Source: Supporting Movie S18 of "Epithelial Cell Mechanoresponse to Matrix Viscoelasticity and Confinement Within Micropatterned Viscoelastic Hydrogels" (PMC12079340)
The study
The authors make polyacrylamide hydrogels that are soft (about 0.3 kPa) or stiff (about 3 kPa), and elastic or viscoelastic, coat them with fibronectin either all over or in narrow lines, and test how single human breast epithelial cells (MCF-10A) spread, adhere and migrate on them.

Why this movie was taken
It is one of four movies, one per gel type, of adhesions in live cells confined to fibronectin lines (about 5 µm wide). This one is the soft viscoelastic gel. A single cell expresses talin-GFP (CellLight BacMam 2.0), which reports talin, a focal adhesion protein. There is one panel, in grey on a pale background; the contrast appears inverted (darker = more signal), though the paper does not say so. The line itself is not marked in the frames shown. Images were taken every 50 s for 30 min with a 100× objective; the clock reads mm:ss. Scale bar 10 µm.

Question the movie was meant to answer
How is talin distributed in a cell confined to a line on this gel, does that distribution change over 30 min, and does the cell's shape or position change?

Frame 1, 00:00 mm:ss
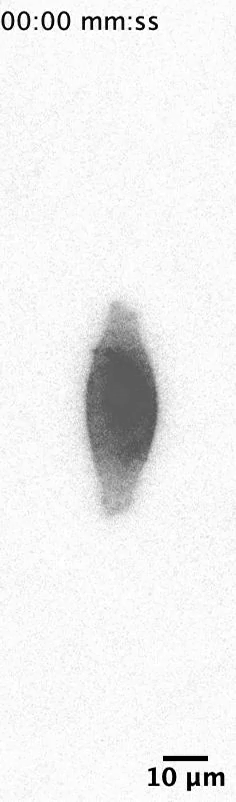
This MCF-10A cell grips a soft gel through integrins bound to fibronectin. Talin joins the integrin tails to actin. In other work, actomyosin force stretches talin, exposes its vinculin-binding sites and reinforces the link (PMC7305319); talin that is not engaged stays in the cytoplasm. A gel of about 0.3 kPa resists little, so clutches may fail to build enough tension to mature. What viscous loss adds is less predictable: in tumour cells its effect depends on stiffness (PMC7892690). The fibronectin line further limits where integrins can bind. The movie tests whether talin gathers into lasting adhesions here, and whether the cell moves.

At the start the cell is a spindle, about 48 µm long and 16 µm across its middle, tapering to two blunt ends roughly 7 µm wide. Those ends are close to the line's width, so they are probably the parts shaped by the fibronectin, while the body bulges beyond it, presumably rounded up over non-adhesive gel. Talin-GFP is diffuse and strongest in the body, fainter in both ends, with no distinct plaques. That fits a large cytoplasmic pool in a thick cell, although the signal is saturated over much of the body and could hide small adhesions beneath. One small talin spot sits on the flank, at the shoulder beside one end, probably off the fibronectin, so a membrane fold is as likely as an adhesion. The two ends look similar, so the cell shows no clear front or rear yet.

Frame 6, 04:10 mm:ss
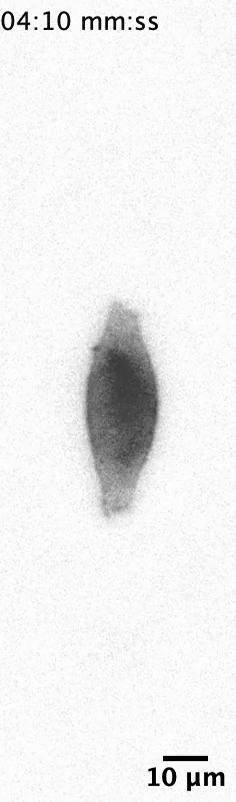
The cell holds its position and its spindle shape for these four minutes: both ends stay in place and the flanks keep their curve. Its grip is therefore steady enough to balance contractility, and neither end has become a leading edge.

Talin stays mostly diffuse. The even, saturated signal in the body gives way to a gradient, densest in the central body toward the end with the shoulder spot, but this probably reflects bleaching and display rescaling rather than talin moving. The dense region probably marks where the cell is thickest.

The opposite tip now shows a slightly stronger, grainy talin rim. This could be small, young integrin clusters at the line-bound edge, though it is barely above noise and could be a membrane fold. The shoulder spot persists throughout without clear growth, which rules out a one-frame fluctuation but does not separate a fold from an adhesion. No elongated, mature plaque is visible.

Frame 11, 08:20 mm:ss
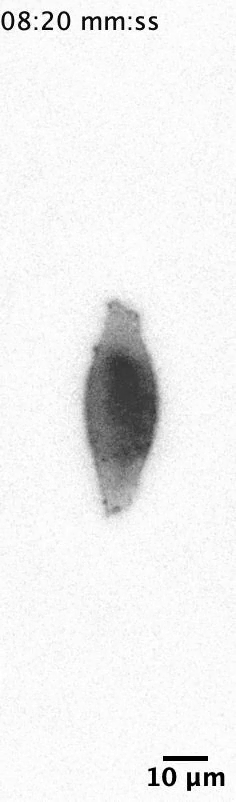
The cell still holds its place and spindle shape, with no net advance or retraction, so contractility and grip stay balanced. Talin remains mostly diffuse, but small dots now separate from it at both tips. At the tip that had the grainy rim, two dots about 3 µm apart, one on the end edge and one near a corner, are first resolved at 05:00 and are distinct at the same two sites by 07:30. This return to fixed sites makes small clusters more likely than noise. The tip beside the shoulder spot fills out at its corners around 06:40–07:30 and then shows faint dots along its blunt edge.

These are probably small integrin-talin clusters at the line-bound ends, where pulling along the cell's axis would be concentrated. A slow focus change could also be bringing the ends into view, and membrane folds remain possible. None lengthens into a plaque, consistent with a soft gel giving too little resistance for reinforcement.

The shoulder spot persists, but its strength flickers, peaking at 07:30 and fading by 08:20, so it shows no steady growth.

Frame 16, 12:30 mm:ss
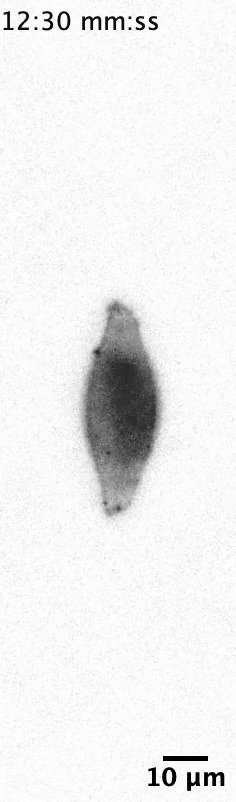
The cell remains anchored without net migration, but adhesion at its two ends now looks unequal. At the end beside the shoulder spot, one corner dot of talin strengthens until 10:00 while shifting about 2 µm toward the body as the corner draws back. It then fades by 10:50 and is lost by 11:40, when the edge has partly filled out again. A small integrin cluster was probably dragged inward by actomyosin and disassembled before it could mature, as a weak clutch on a soft gel might do. A collapsing membrane ruffle could look similar.

At the opposite tip, the two dots hold their sites, and both strengthen by about half at 11:40. By 12:30 the one on the end edge keeps that gain while its corner neighbour drops back. This anchorage therefore seems longer-lived, and one cluster may be starting to outgain the other, though neither elongates.

The shoulder spot is stronger by 12:30, despite a dip at 11:40. This weakens the earlier reading of flicker without growth: talin may be accumulating there, but a compact spot on the bulging flank could still be folded membrane.

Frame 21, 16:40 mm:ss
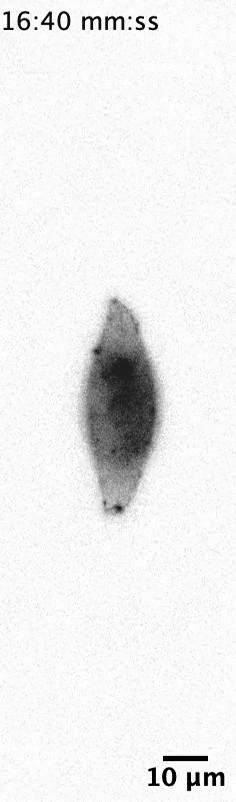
The cell keeps its position and length, but its two ends now differ more clearly. At the end away from the shoulder spot, the dot on the end edge gains strongly from 12:30 to 15:50 and is still strong at 16:40. Its corner neighbour does not gain with it, so a change of focus alone cannot explain the rise. This is probably an integrin cluster, already several minutes old, now recruiting talin faster than it loses it. It weakens the earlier suggestion that the gel prevents reinforcement: one site can strengthen here, though it stays about 1.5 µm across, without an axial plaque. Local membrane folding could still contribute.

The end beside the shoulder spot reshapes instead. One corner slopes back, leaving a narrower, skewed tip, probably where weakly held membrane yields to cortical tension. A dot reappears on the sloping side, close to where the dragged-in dot was lost, and is strongest at 15:00. A weaker one gathers at the apex by 16:40, so this end may be making contacts too.

The shoulder spot persists without further growth, so it no longer supports steady talin accumulation. A dense patch becomes compact in the nearby body; receding saturation could explain much of this, and it is more likely thick cytoplasm than adhesion.

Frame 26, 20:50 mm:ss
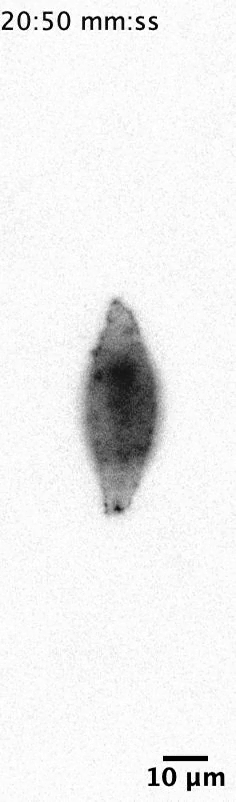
The cell keeps the same anchorage and makes no net move, while talin along its flank rearranges. At the end away from the shoulder, the strong dot stays at the edge in every frame with its weaker corner neighbour, which peaks at 18:20 and eases by 20:50. The strong dot has been distinct at this site for about 13 minutes, so it is probably a stable integrin-talin cluster rather than a passing fold. It no longer gains, and it neither elongates nor slides inward, so reinforcement seems to stop at a small size.

The shoulder spot weakens and becomes less compact, while a second spot emerges about 5 µm farther toward the cell's middle, hinted at by 19:10 and distinct by 20:50. The first spot persists, so this is not simple translocation. The newcomer could be local talin recruitment, but in the thick body a membrane fold or vesicle is as plausible.

The end beside the shoulder briefly bulges at one corner around 19:10, then tapers more evenly, a small edge fluctuation without advance. Its apex dot persists and is stronger by 20:50, so talin is not confined to the opposite end. The flanks blur while the tips stay crisp, so the focal plane has probably drifted toward the gel; the changing shape of the dense body patch may partly reflect this.

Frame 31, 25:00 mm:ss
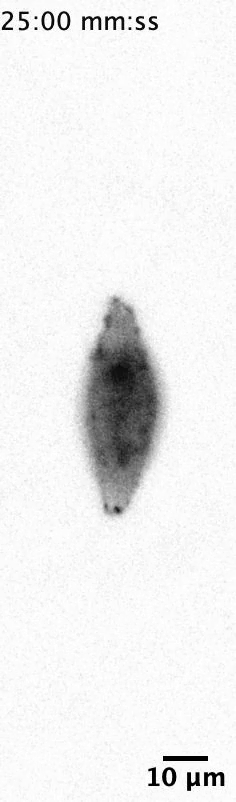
The cell stays anchored at both ends without net movement, and talin at the end away from the shoulder remains the most durable. Its strong dot has now been distinct for over 17 minutes, and its corner neighbour persists with only small fluctuations. These are probably two small integrin-talin clusters sharing the load, with enough turnover to persist but still no elongation or inward slide. A fainter third dot shows at the far corner, clearest around 23:20–24:10.

The newer flank spot holds until about 22:30, then fades almost in place and is no longer distinct by 25:00. That makes it a passing feature, a vesicle, a fold or a short-lived cluster, rather than a new anchorage. The first shoulder spot persists but broadens and loses contrast.

The shoulder end is not bare. Its apex dot is strongest at 21:40–23:20 and weakens at 24:10 without vanishing. A talin spot on one side of the neck peaks at 22:30 and remains through 25:00, and a weaker one on the opposite side is clearest at 23:20. The neck keeps its width, so these are not simply concentrated by a narrowing edge. They may be small adhesions along the two margins of the fibronectin line, though membrane folds remain possible.

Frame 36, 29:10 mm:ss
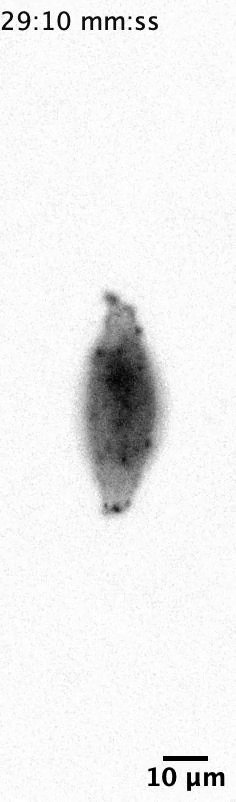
The cell ends this interval still anchored, with talin turning over fastest at the shoulder end. One corner of that tip pushes out from 25:50, by about 2 µm at the corner and 1 µm beyond the former tip, and talin is concentrated in it by 29:10. This is probably a small actin-driven protrusion that may be forming a new contact, although folded membrane could look the same; the opposite end does not follow, so it is not migration.

The neck spot rises again at 26:40, bulging slightly from the edge, then fades by 28:20, after at least six minutes. On the opposite side of the neck, the weak spot dims at 25:50 and then strengthens to 29:10 at the same site. Clusters or folds thus come and go in strength here, but partly at fixed places. The shoulder spot regains some contrast, so its earlier broadening was not a lasting loss.

At the other end, the strong dot dips by about a quarter around 26:40 and recovers by 29:10, while its corner neighbour changes less; talin there is exchanging, not locked in. The faint far-corner dot is also clear again. In the body near this end, a dense talin patch gathers from 25:50, is strongest at 26:40–27:30 and has faded by 29:10. Being broad and transient, it is more likely cytoplasm or membrane than an adhesion.

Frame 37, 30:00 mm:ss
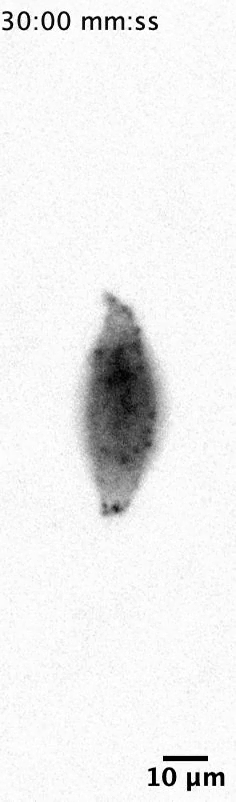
The cell ends the half hour without having moved. In these last 50 s, talin thins out in the small protrusion at the shoulder end, though the protrusion itself stays out, while the neighbouring corner draws in and leaves the tip more pointed. This weakens the idea that the extra talin in the protrusion marked a growing contact, although a dot remains at the apex. The spot on the neck also dims in place, and the shoulder spot softens slightly. Because all three dim together, a small focus change at this end could contribute, though the dots at the opposite end stay sharp.

There, the strong dot and its near-corner neighbour persist, more than 22 minutes after both became distinct, while the far-corner dot is less distinct. Over 30 min, then, talin remains mostly diffuse, with small, probably adhesive clusters at both ends that differ in strength and steadiness. No elongated plaque forms, and the spindle shape barely changes. Whether softness, viscous dissipation or confinement limits the clusters cannot be told from this cell alone.

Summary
This MCF-10A cell holds a soft viscoelastic gel through integrins that talin couples to actin. In other work, force across talin reinforces adhesions (PMC7305319); a soft gel is expected to supply less of it. The cell stays a spindle about 48–50 µm long for 30 min, its tapered ends probably on fibronectin and its body bulging beyond it. Talin is mainly diffuse, with small dots at both tips by 08:20. At the end beside the shoulder spot, one dot shifts about 2 µm inward and is lost by 11:40, probably a failed clutch. At the opposite end, a dot resolved from 05:00 and distinct from 07:30 strengthens between 11:40 and 15:50 and lasts to 30:00, beside a weaker neighbour. The shoulder end reshapes: it skews by 16:40, an apex dot and spots on both sides of its neck rise and fall, and a corner protrudes from 25:50, then loses some talin by 30:00. Grip and contractility thus stay roughly balanced while individual contacts, probably small integrin clusters, change in strength.

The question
The movie answers this partly. Talin is mostly diffuse at 00:00, though saturated signal could hide adhesions. Small dots at the tips at 08:20 are probably adhesions. The distribution changes modestly: a strong dot at the end away from the shoulder is present at 16:40, 25:00 and 30:00, while talin at the other end keeps shifting. No elongated plaque appears. The cell does not migrate, and only its tip outlines change (compare 00:00, 16:40 and 30:00). Bleaching, display rescaling and a probable focus drift toward the gel make some dots look as if they emerge, but the main dot outgains its neighbour, so its growth is probably real. In the companion line movies, the soft elastic cell also shows only compact talin dots, whereas the two stiff-gel cells start with talin streaks about 4–5 µm long along the line. That points to softness more than viscosity, but it is one cell per gel. Talin alone cannot prove adhesion, and the line is unmarked.

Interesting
First, the two ends hold talin differently. One end keeps a strong dot and a neighbour at fixed sites for over 22 minutes; the other keeps a weaker apex dot for about 14 minutes, while its neck spots wax and wane over minutes. This could be early polarity without migration, or uneven fibronectin. I am fairly sure of the difference in strength and steadiness, unsure of the cause. Labelled fibronectin, traction maps and longer movies would test it.

Second, the durable dot strengthens, then stays about 1.5 µm across, dips by about a quarter around 26:40 and recovers, and neither elongates nor slides inward. Its growth may be limited by tension, or by the space at the line's edge. The longer streaks in the stiff-gel movies, also on lines, favour tension. Confidence is moderate. Vinculin co-imaging, a talin tension sensor and more cells per gel would separate these.

Third, the shoulder spot lasts all 30 min on the bulging flank, a dense patch gathers and fades in the body at 25:50–29:10, and more dots are visible along the body by 30:00. They could be contacts beyond the line, vesicles or membrane folds; fading diffuse signal and focus drift may simply unmask them. Confidence is low. TIRF or confocal stacks with integrin and membrane markers would decide.

